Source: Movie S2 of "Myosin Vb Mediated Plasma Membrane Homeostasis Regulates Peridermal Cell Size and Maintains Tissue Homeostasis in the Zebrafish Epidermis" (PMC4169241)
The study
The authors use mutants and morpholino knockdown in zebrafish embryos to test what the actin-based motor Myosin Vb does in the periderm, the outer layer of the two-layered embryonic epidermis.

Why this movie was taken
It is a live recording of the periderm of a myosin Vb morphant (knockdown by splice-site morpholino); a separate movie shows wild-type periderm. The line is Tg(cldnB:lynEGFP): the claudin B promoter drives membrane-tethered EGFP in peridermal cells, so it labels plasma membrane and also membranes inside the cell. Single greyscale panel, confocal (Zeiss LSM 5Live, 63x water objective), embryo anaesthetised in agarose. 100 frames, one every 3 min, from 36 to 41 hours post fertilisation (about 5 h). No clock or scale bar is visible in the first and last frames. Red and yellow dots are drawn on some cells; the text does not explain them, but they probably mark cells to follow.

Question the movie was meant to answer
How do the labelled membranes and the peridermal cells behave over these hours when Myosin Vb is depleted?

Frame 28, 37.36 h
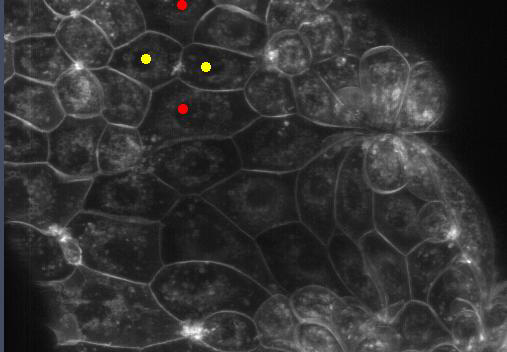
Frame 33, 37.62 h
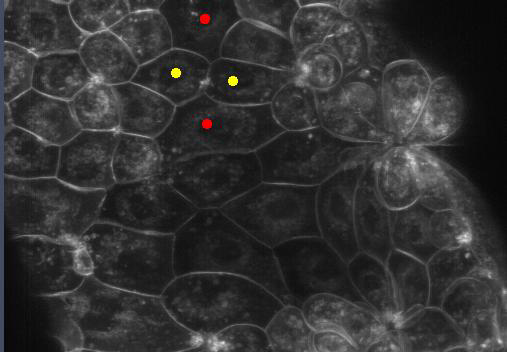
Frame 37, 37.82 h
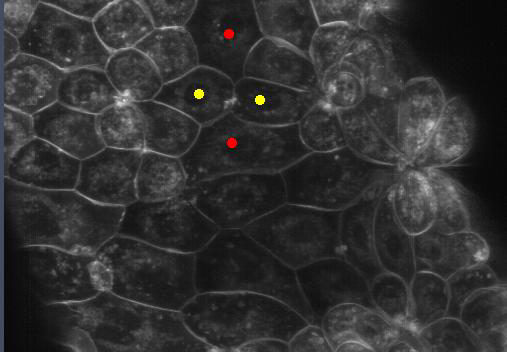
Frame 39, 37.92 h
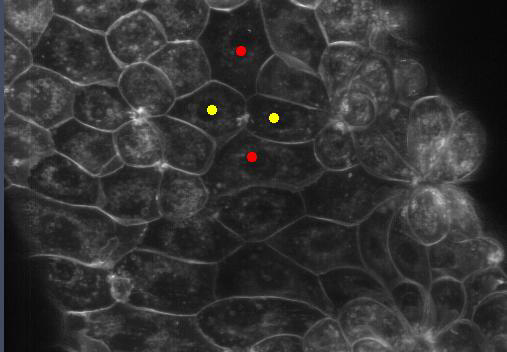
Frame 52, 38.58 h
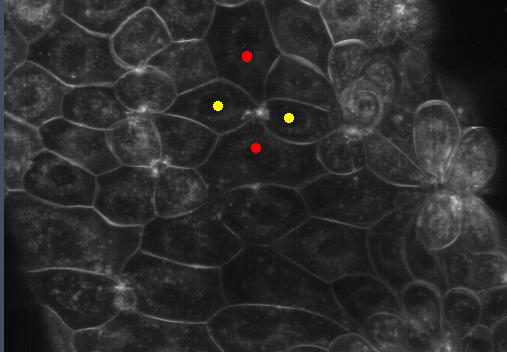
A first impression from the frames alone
A rounded cell shows a ring inside a ring, then a spiral membrane, then a blurred bulge. Seen: from about 37.4 h the rounded cell has an inner ring with granular contents inside an outer ring. At about 38.3-38.8 h the inner profile looks like a coil open toward one side, then widens and blurs by 39.0 h. The notes call this nested or swirled without a mechanism. Inference: it could be a cell partly wrapped or engulfed by a neighbour (entosis-like), one cell sliding over another during delamination, an apical margin shrinking above a swollen body, or spiral folds or microridges on a contracting surface. The order ring, coil, bulge over about an hour argues against a momentary focus slip but does not exclude slow movement through the optical section.

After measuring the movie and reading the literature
A bulging skin cell looks like a coil
In one zebrafish embryo depleted of the motor protein Myosin Vb, one outer skin cell appears to lose a side, rounds up and bulges, and for about an hour its outlines look like rings and then a coil; overlapping outlines of bulging cells are the likeliest reason, but depth was not tested.

First, what could not be tested: there is no z-stack, nuclear label, second membrane colour or age-matched wild type, and no tool calls remain. The account below concerns one cell in one embryo.

The reader's description holds. In drift-corrected crops the cell beside the right-hand marked cell shows nested rings from about frame 26, an inner arc within an outer arc at frames 32-37, a coil-like contour at 44-54, and a textured bulge covering it at 55-65. Scene-wide sharpness is steady during the last step; local movement through the section is not excluded.

Followed backwards, the cell is an ordinary polygon at frames 1-13. By frames 15-17 a bright spot has replaced its short left side; the peak there roughly doubles, from 86-103 to 186-222. Rounding follows. This order matches the source paper's spurts, which remove membrane between two cells just before rounding (Figure S5). That the spot here is endocytosis, or causes the rounding, is inferred.

The innermost ring, near 9 px, is granular and resembles the perinuclear vesicle rings of Figure 2. The others are thin contours. In the coil the traced radius grows from 14-16 to 23-28 px over half a turn, yet one off-centre circle fits within 1.0-1.5 px in 4 of 13 frames. In 9 of 13 it fits poorly, several with visible trace failures. So eccentric outlines suffice in those four frames, and a true spiral is not refuted elsewhere. Bulging cells that overhang their neighbours, as Figure 1H suggests, would give such outlines; which line belongs to which surface is untested. Peripheral microridges (Figure 4D,F) may contribute.

Engulfment is weakly supported: the cell has its own junctions beforehand, and no cell is seen entering. Extrusion stays open: a dark gap appears at frame 75 and three outlines seem to become two by frame 77, but identities are ambiguous. Later work found extrusion and delamination rare in these morphants at 50-53 h.

Evidence against a special status: the ring detector scored wild type as highly as most of this movie, and a wild-type cell shows a contour within a contour when a thin sheet crosses it. By eye, 0 of 3 other movies show the sequence, none age-matched.

The nearest paper opened is the source, which reports the spurts, rounding and bulging. Only the description of this one coil-like view is left as new. Figures 3, 6, 7, S1-S4 and S7-S9 were not opened.

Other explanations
1. Concentric microridges or folds on a shrinking apical surface, about 12%. For: Fig. 4D,F ridges parallel to the edge in morphants. Against: arc gap of roughly 7 px, read off a check without a scale bar. Untested: no actin or ridge label.
2. Extrusion or delamination, about 12%. For: bulge; dark gap at frame 75 (minimum 20.7; outside 10); three outlines apparently becoming two by frame 77. Against: identities ambiguous at frames 74-77, no shed body seen, rare in later morphant movies at 50-53 h.
3. Cell-in-cell or engulfment, about 6%. For: nested contours with contents. Against: the cell has its own junctions beforehand, no entering cell is seen, one vesicle ring is seen. Nuclei are unlabelled, so not excluded.
4. Slow local movement through the optical section of an otherwise unchanged cell, about 5%. Against: the side is replaced by a spot and the outline changes; global focus is steady. As a contributor it is likely.
5. Something else, about 5%.

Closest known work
Nearest, opened: PMC4169241 (source) reports spurts, rounding and bulging in this morphant and movie. Left as new: only the description of one nested, then coil-like, profile.
PMC8496789 (passages opened, figures not viewed): live imaging of the same morphant line; rounded cells are mostly retained, some reintegrated, extrusion and delamination rare; rosettes quantified. Differs: live data at 48-55 h; a keyword search for engulfment, cell-in-cell and concentric gave no such passage.
PMC5161235 (passages opened): 3-5 um inclusion bodies in enterocytes of this mutant; different tissue and structure.
Titles and openings only: PMC4309568, PMC4895443, PMC6704121 (microridges); PMC5665469, PMC6224566 (extrusion). The one entosis search gave no zebrafish epidermis case; one search does not establish absence.

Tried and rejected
Automatic nested-ring detector: failed. Top scores were 0.40-0.53 in wild-type S1 (8 frames) and 0.43-0.72 in the main movie (22 frames); the target (0.27-0.57) was not the top hit in general, so the double contour is not shown to exceed background by this measure, and absence in wild type rests on the eye. Contour tracing and circle fits: poor in 9 of 13 frames. Ring radii came from a centre search biased toward rings. Cell counting, frames 68-84: inconclusive. Wild-type S3: a thin sheet crosses a rounded cell and draws a contour within a contour; not the same event, but it shows that a nested look alone is not specific to the morphant.

